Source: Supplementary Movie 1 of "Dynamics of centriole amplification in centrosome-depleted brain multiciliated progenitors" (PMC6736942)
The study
Multiciliated cells must make many centrioles to grow many cilia. Using cultured mouse ependymal progenitors, the authors ask how this relates to the two centrioles of the existing centrosome, and compare normal cells with cells whose centrosomal centrioles were removed by a Plk4 inhibitor.

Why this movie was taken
It follows a cell with both centrosomal centrioles ("2cc"). The cell carries Centrin 2-GFP (Cen2GFP; greyscale), which marks centrioles and forming procentrioles. Single panel, live spinning-disk imaging, 63x, one time point every 40 min, z-step 0.7 µm; printed clock 00:00 to 16:40 (h:min). Still images may be repeated in the file. Green arrows: centrosomal centrioles. Arrowheads: "halos" or "flowers", the authors' names for Cen2GFP shapes of procentrioles around organelles called deuterosomes. X: GFP aggregate, not a centriole. Printed text gives the authors' stage name and a count; counts were made in 3D, so may not match the view. Scale bar 5 µm.

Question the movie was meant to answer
Where and when do Cen2GFP structures appear, and how do their number, shape and position change over time?

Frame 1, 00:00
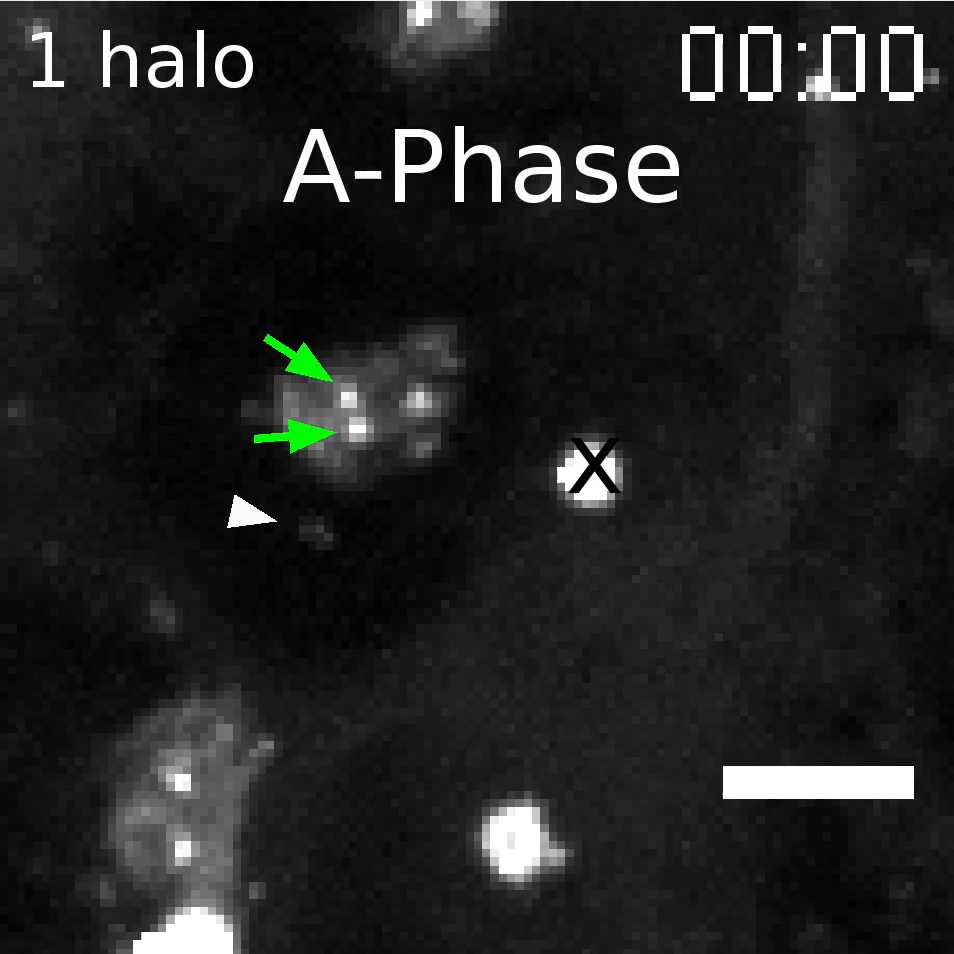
This ependymal progenitor has stopped dividing and is starting to build the many centrioles that will serve as basal bodies for its motile cilia. A cycling cell makes only one procentriole per parent centriole. From other work, multiciliated cells get past that limit by loading many procentrioles, using Plk4-dependent assembly machinery, onto deuterosomes as well as onto the centrosomal centrioles. The procentrioles grow together (G-phase), then detach and become basal bodies (D-phase). The experiment asks whether the old centrosome seeds or organises this production, and this cell, with both centrosomal centrioles, is the reference for cells that have lost them.

The cell is early in amplification (A-phase). Its two centrioles lie about 1 µm apart, as compact Cen2GFP foci inside a diffuse, patchy Cen2GFP cloud, which probably reflects centrin concentrated around the centrosome before or during procentriole assembly. Unmarked brighter spots in the cloud could be forming structures or local centrin accumulations; this view cannot separate them. The single counted halo is faint and lies about 3 µm from the centrioles, just outside the cloud, so its procentrioles probably still hold little centrin. Its position alone does not show where it was born, since it could have formed there or moved out from the centrosome before filming.

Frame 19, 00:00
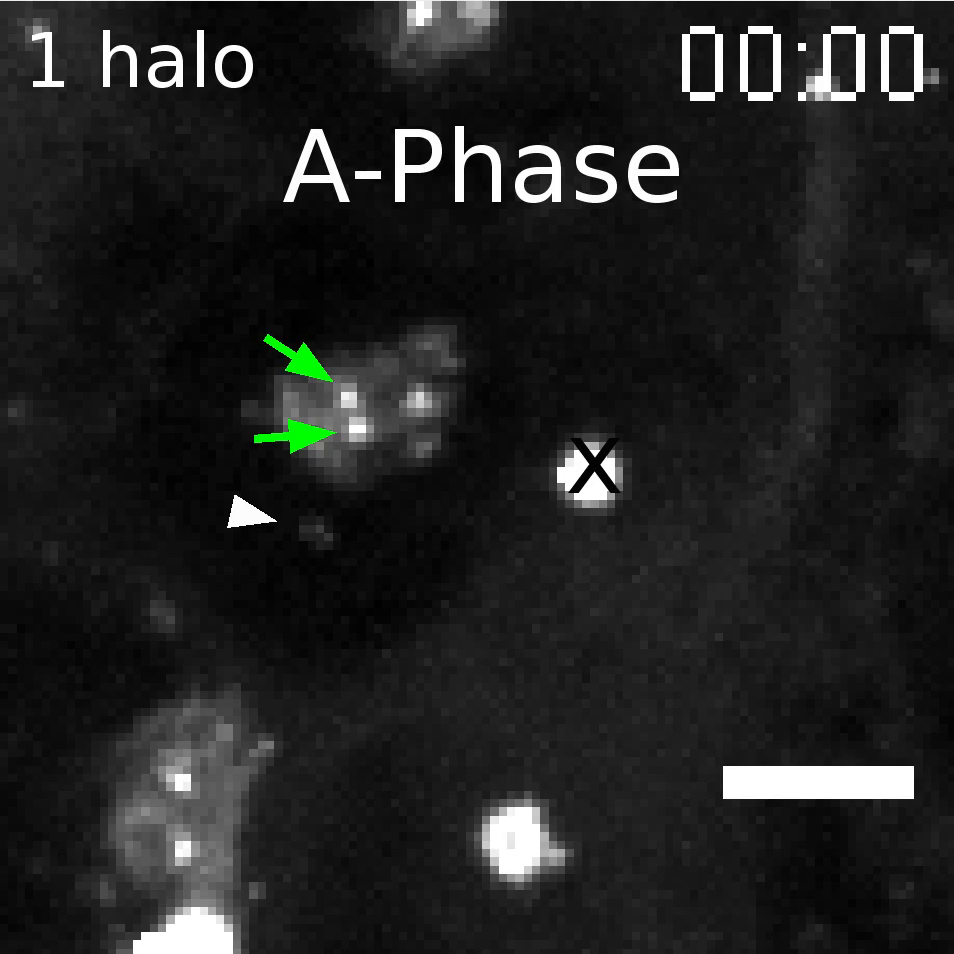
The cell is still at the same moment of early A-phase: the clock remains at 00:00 and the Cen2GFP pattern is unchanged, so this is a repeat of the first time point with no biological time elapsed. The two centrosomal centrioles, the surrounding centrin cloud and the single faint halo just outside it therefore cannot be called stable or stalled, and the halo's origin remains open. The next real time point, 40 min later, is the first that can show whether new halos appear beside the centrioles, within the cloud or away from both. Even then, a gap that long could hide a halo forming at the centrosome and moving off between exposures.

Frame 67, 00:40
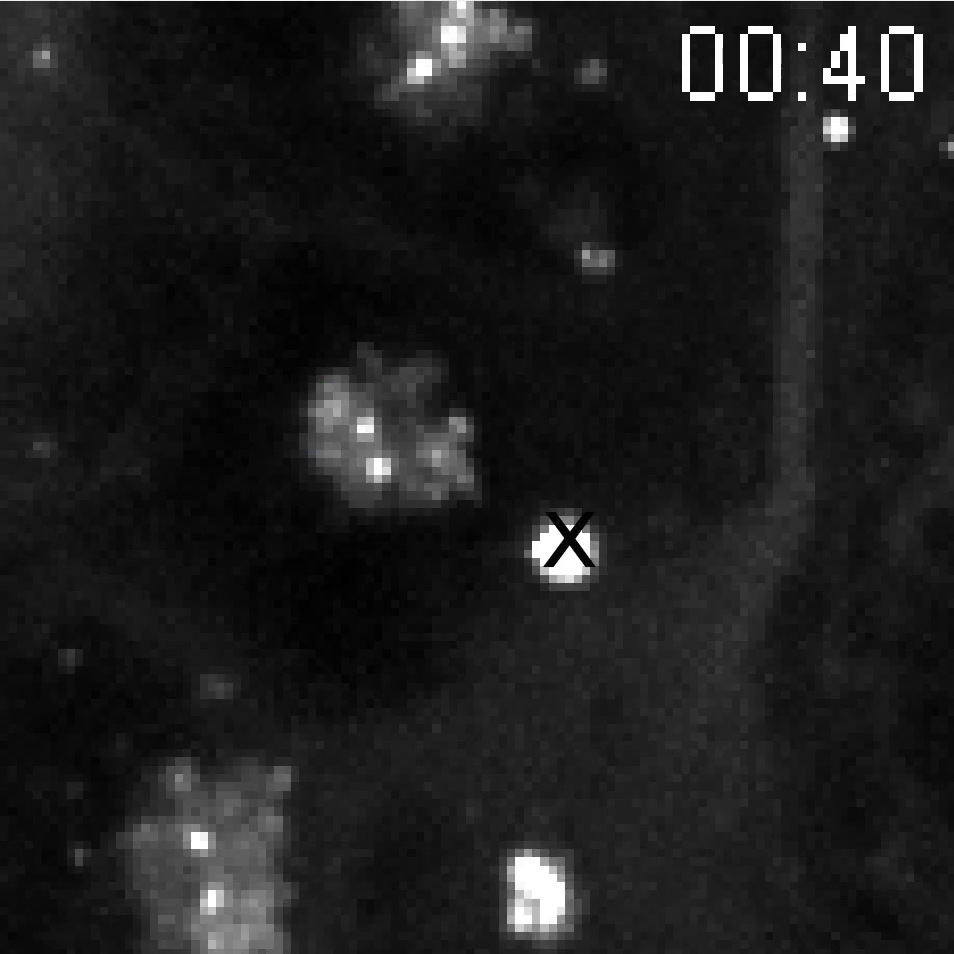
The cell seems to remain in early amplification, with its Cen2GFP cloud reorganising around the centrosome. The two centrosomal centrioles are still paired about 1 µm apart, while the cloud has become more compact and granular, with brighter clumps on both sides of the pair. These clumps could be centrin-rich material gathering or procentrioles beginning to take up Cen2GFP. None is yet a clear ring, so I would not call them new halos.

The faint halo counted at 00:00 is no longer visible at its earlier place beside the cloud. It may have left the imaged plane, moved, or merged with the cloud; loss of the structure is only one possibility. A small, possibly ring-like body now lies nearly 8 µm from the centrioles. It may be a deuterosome carrying procentrioles, but the stage label covered that region before, so it need not be new, and this view cannot show whether it came from the centrosome. Neighbouring structures shifted too, so the centrosome's displacement is not evidence of active migration.

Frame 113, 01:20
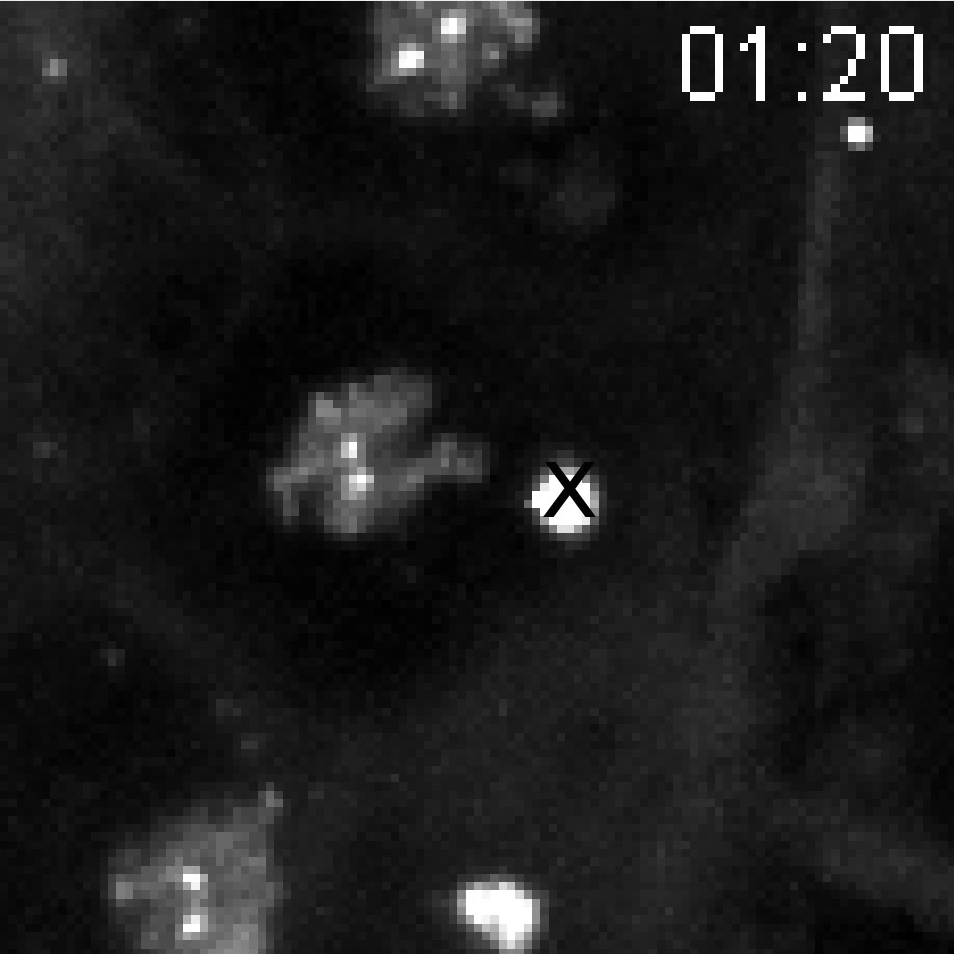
The cell is still in early amplification, and its centrosome-associated centrin is being rearranged rather than resolving into visible halos. The two centrosomal centrioles remain compact foci about 1 µm apart, while the Cen2GFP cloud around them has changed from separate granular clumps into smoother, connected lobes, with one arm reaching roughly 3 µm out. The clumps seen at 00:40 did not brighten or become rings, which favours mobile centrin-rich material over procentrioles steadily loading centrin, though small ones could be hidden in the cloud. Microtubules focused at the centrosome might shape such arms, but nothing here labels them.

The possible ring about 8 µm away is no longer visible, so my suggestion that it was a procentriole-bearing deuterosome is weaker; it may have left the plane or belonged to a neighbouring cell. Neighbouring cells also keep a pair of foci within a cloud, so this arrangement is not unique to the followed cell. No halo can be seen emerging from either centriole.

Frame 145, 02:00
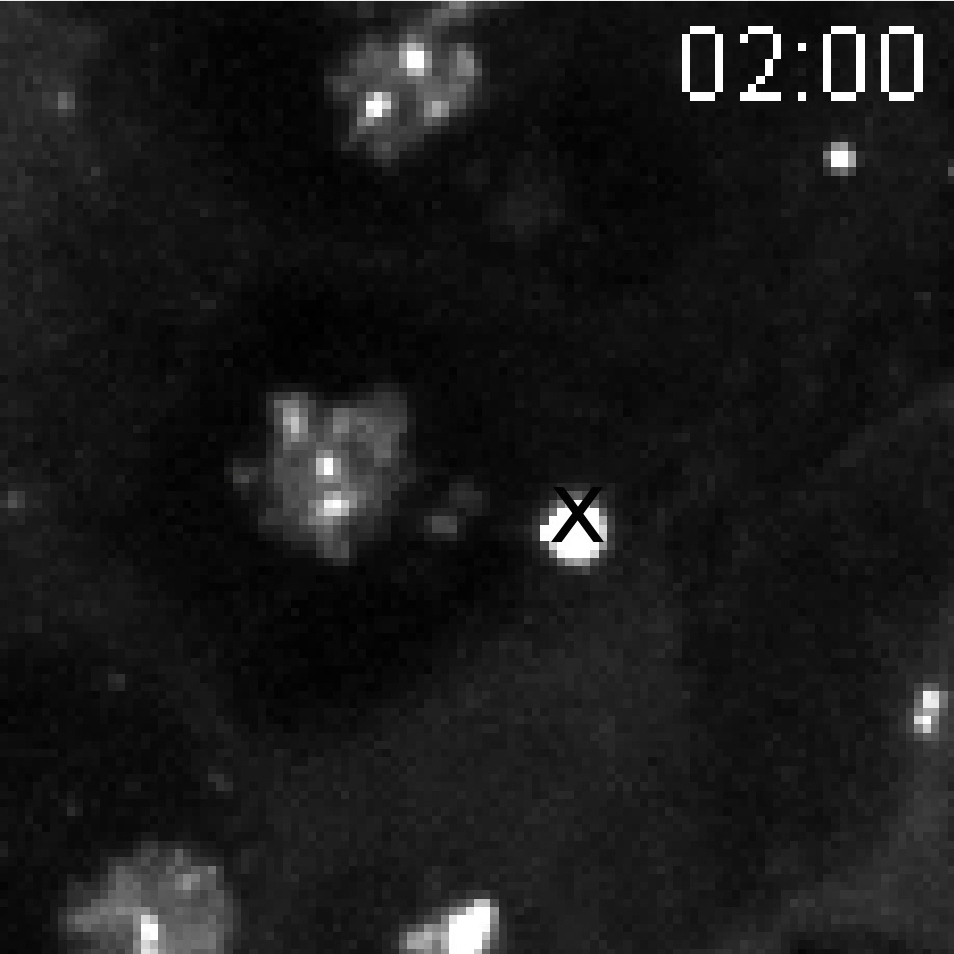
The Cen2GFP cloud keeps remodelling around the centrosome: the arm seen at 01:20 is no longer continuous, and two small, faint bodies now lie near where its tip was, about 3 µm from the centrioles. The arm may have broken and left its tip behind, or the connecting part may lie outside this view. These bodies could be centrin-rich granules or deuterosomes whose procentrioles hold little centrin. Neither is clearly a ring, and a 40-min gap cannot show that either one budded from a centriole.

The two centrosomal centrioles stay paired. The lower one looks broader on one side, perhaps from a procentriole or cloud material beside it. An elongated, bright focus lies at the cloud's edge, about 1.4 µm from the upper centriole. A smaller bright spot lay in nearly the same place relative to that centriole at 01:20, so this may be one body gaining centrin rather than a new one, and it is a candidate forming structure only if it persists.

A bright pair of foci, probably another cell's centrioles, now lies at the far side of the field with no obvious cloud. If so, the cloud does not accompany every centriole pair, and may depend on a cell's stage or fate.

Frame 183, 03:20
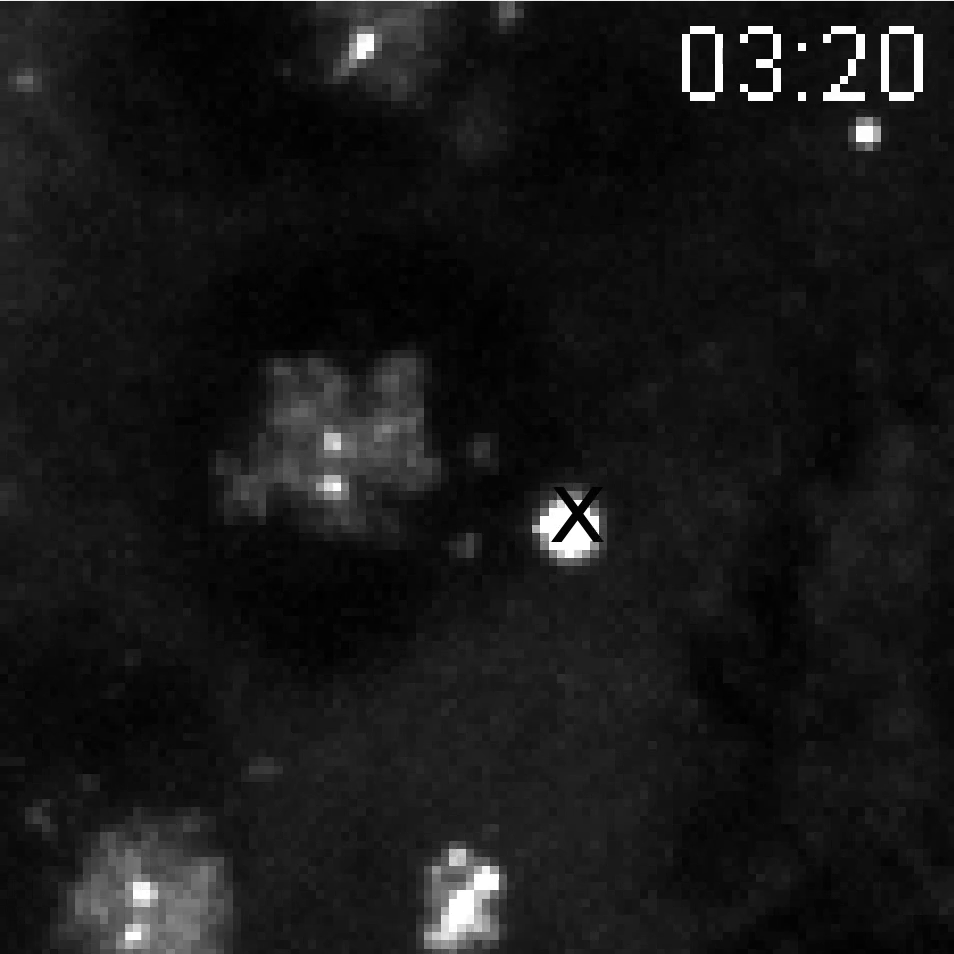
The cell has reached two counted halos, up from one at 00:00, so procentriole production has probably advanced slightly while still in early amplification. The authors mark two small bodies at 02:40. They are probably the pair I left undecided at 02:00, which favours procentriole-bearing deuterosomes over loose centrin granules. Two similar bodies persist at 03:20, still faint and without a printed count, so their procentrioles have probably loaded little Cen2GFP.

The pair separates from about 0.9 to 1.5 to 2.5 µm. Their distance from the centrioles rises to 4–5 µm at 02:40 and then falls to just under 4 µm. If they are the same two, they move independently in the cytoplasm rather than streaming steadily away from the centrosome, and their birthplace remains unseen.

The centrioles stay compact and paired, while the cloud spreads into dimmer lobes about 6 µm across. The elongated focus at its edge is still a brighter patch at 02:40 but blends into a lobe by 03:20, so it was more likely a centrin accumulation lasting an hour or so than a growing procentriole, unless it left this view.

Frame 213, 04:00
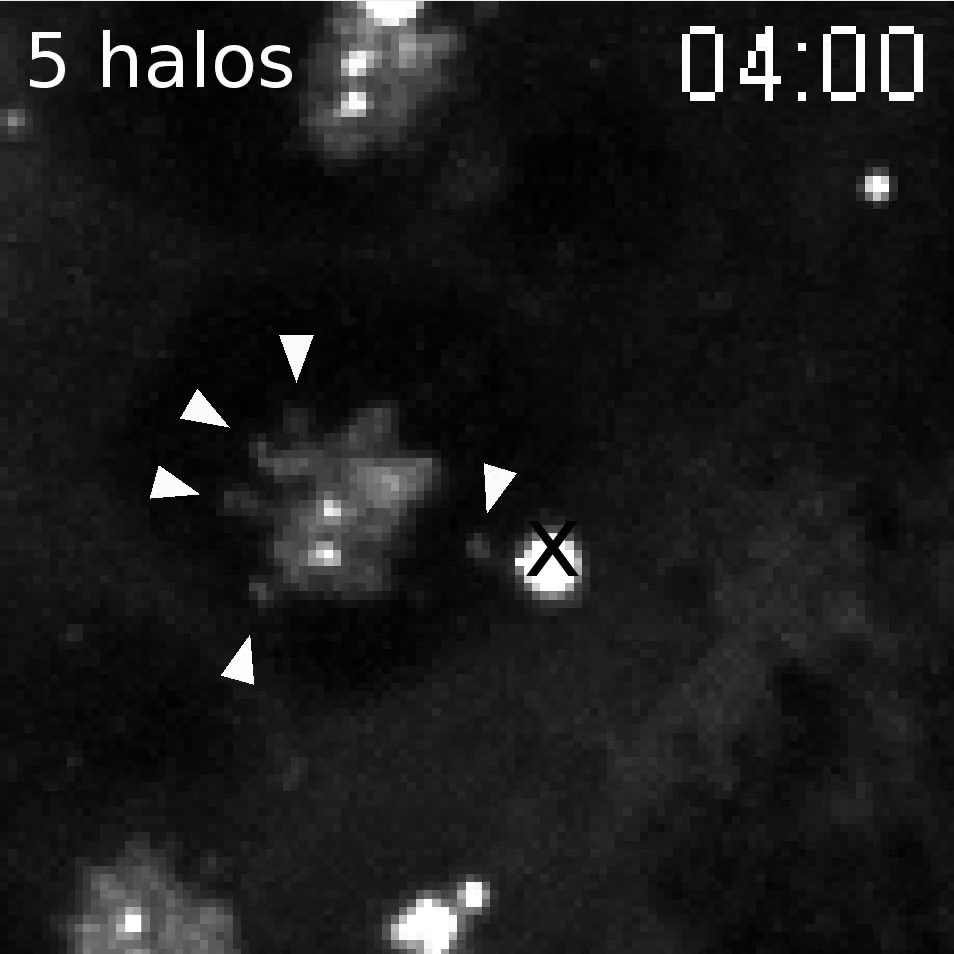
The cell has accelerated amplification: the authors' count rises from two halos at 02:40 to five at 04:00, after gaining only one in the first 160 min. No count is printed at 03:20, so the three additions could fall anywhere in that 80 min. Four halos lie along the edge of the Cen2GFP cloud, about 2–2.5 µm from the nearer centriole and mostly opposite the earlier pair. They are small and dim, as expected if their procentrioles have loaded little centrin.

The cloud has drawn in where these halos appear, leaving faint bodies near its former lobes. Some lobes may therefore have contained assembling structures, which softens my earlier reading of them as only mobile centrin. Deuterosomes could assemble in this centrin-rich zone, or leave the centrosome and become visible only once clear of the cloud's glow; no halo is seen attached to either centriole.

One halo remains about 4 µm away on the earlier pair's side. Its partner is no longer visible there, and may have moved or be one of the other four. The centrioles stay paired, about 1.2 µm apart.

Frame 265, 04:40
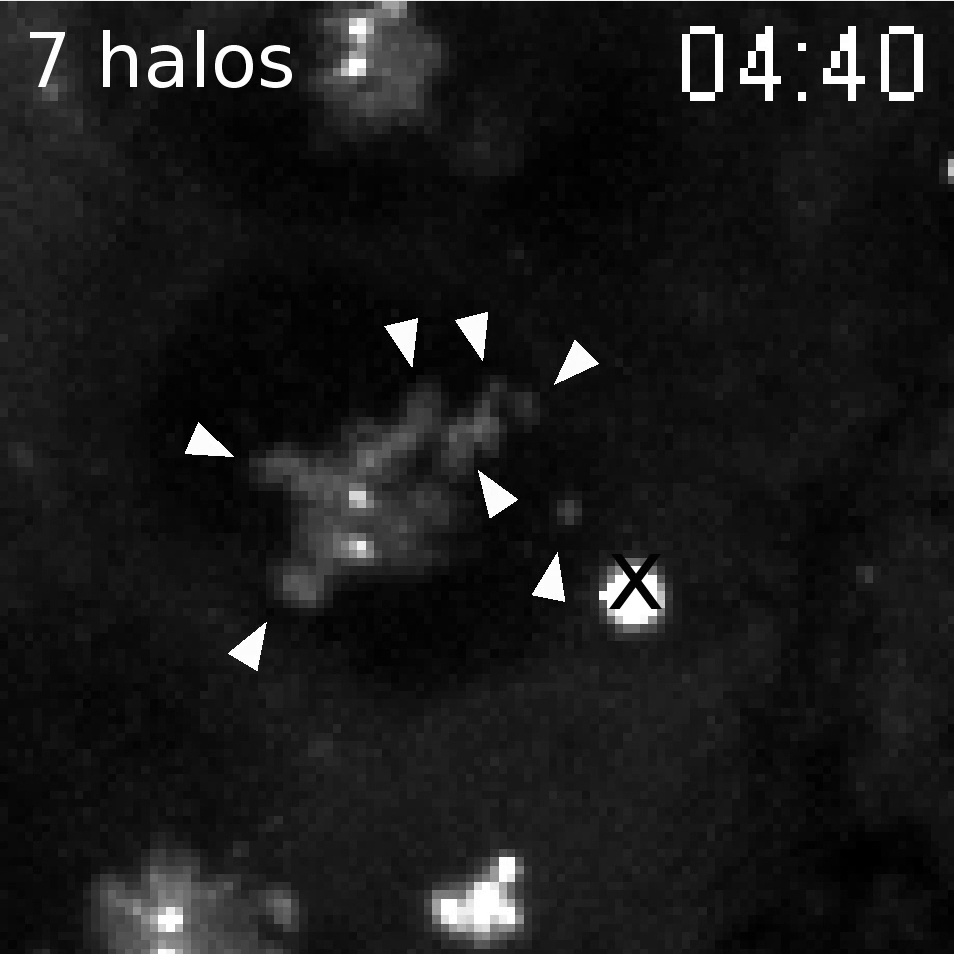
The cell is still adding procentriole-bearing deuterosomes. The count rises from five halos to seven, with most marked structures now on the opposite side of the centrosome. There, the bright lobe of Cen2GFP cloud seen at 04:00 has given way to narrow arms and several small bodies, about 3–5 µm from the centrioles. This strengthens the idea that the cloud hides assembling structures, although 40 min is also long enough for halos to move there.

On the other side, only one of three marked halos remains. The other two may have moved, merged with the cloud or left the view, so gains and losses cannot be matched one to one. The halo beside the lower centriole is larger and brighter, perhaps because its procentrioles are loading centrin or because it overlaps cloud material.

The far halo now lies about 5.5 µm out, but the GFP aggregate also moved away from the centrosome, so this is not evidence of specific transport. The centrioles remain compact and paired, about 1.3 µm apart, with no resolved halo on either.

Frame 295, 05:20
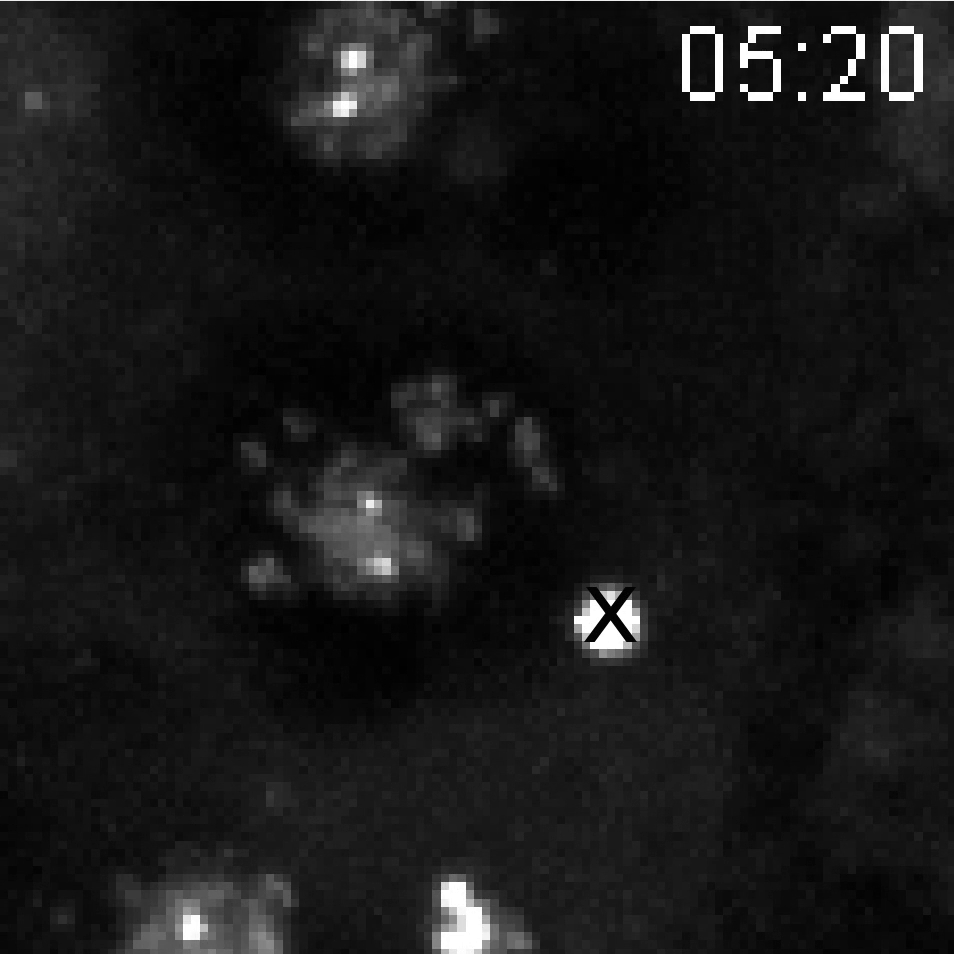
The cell's amplification zone is resolving into discrete bodies around the centrosome. The narrow Cen2GFP arms of 04:40 have given way to separate small bodies in a broken arc, about 2.5–4.5 µm from the nearer centriole, and the remaining cloud is rounder. This supports the idea that the arms contained several poorly resolved deuterosomes, though movement or a different plane could also separate them. No count is printed, so I cannot say how many are new.

The halo beside the lower centriole probably persists as a lobed body. A gap now separates it from the cloud, and it lies about 3.2 µm out instead of 1.8 µm. That fits release from the centrin-rich zone, but cloud contraction would look similar, and it does not show birth on a centriole. The far halo is gone from its earlier place, and may be part of the elongated body on that side.

The centrioles remain compact, slightly farther apart at about 1.6 µm. One neighbour's cloud has also become granular, so it may be entering a similar stage.

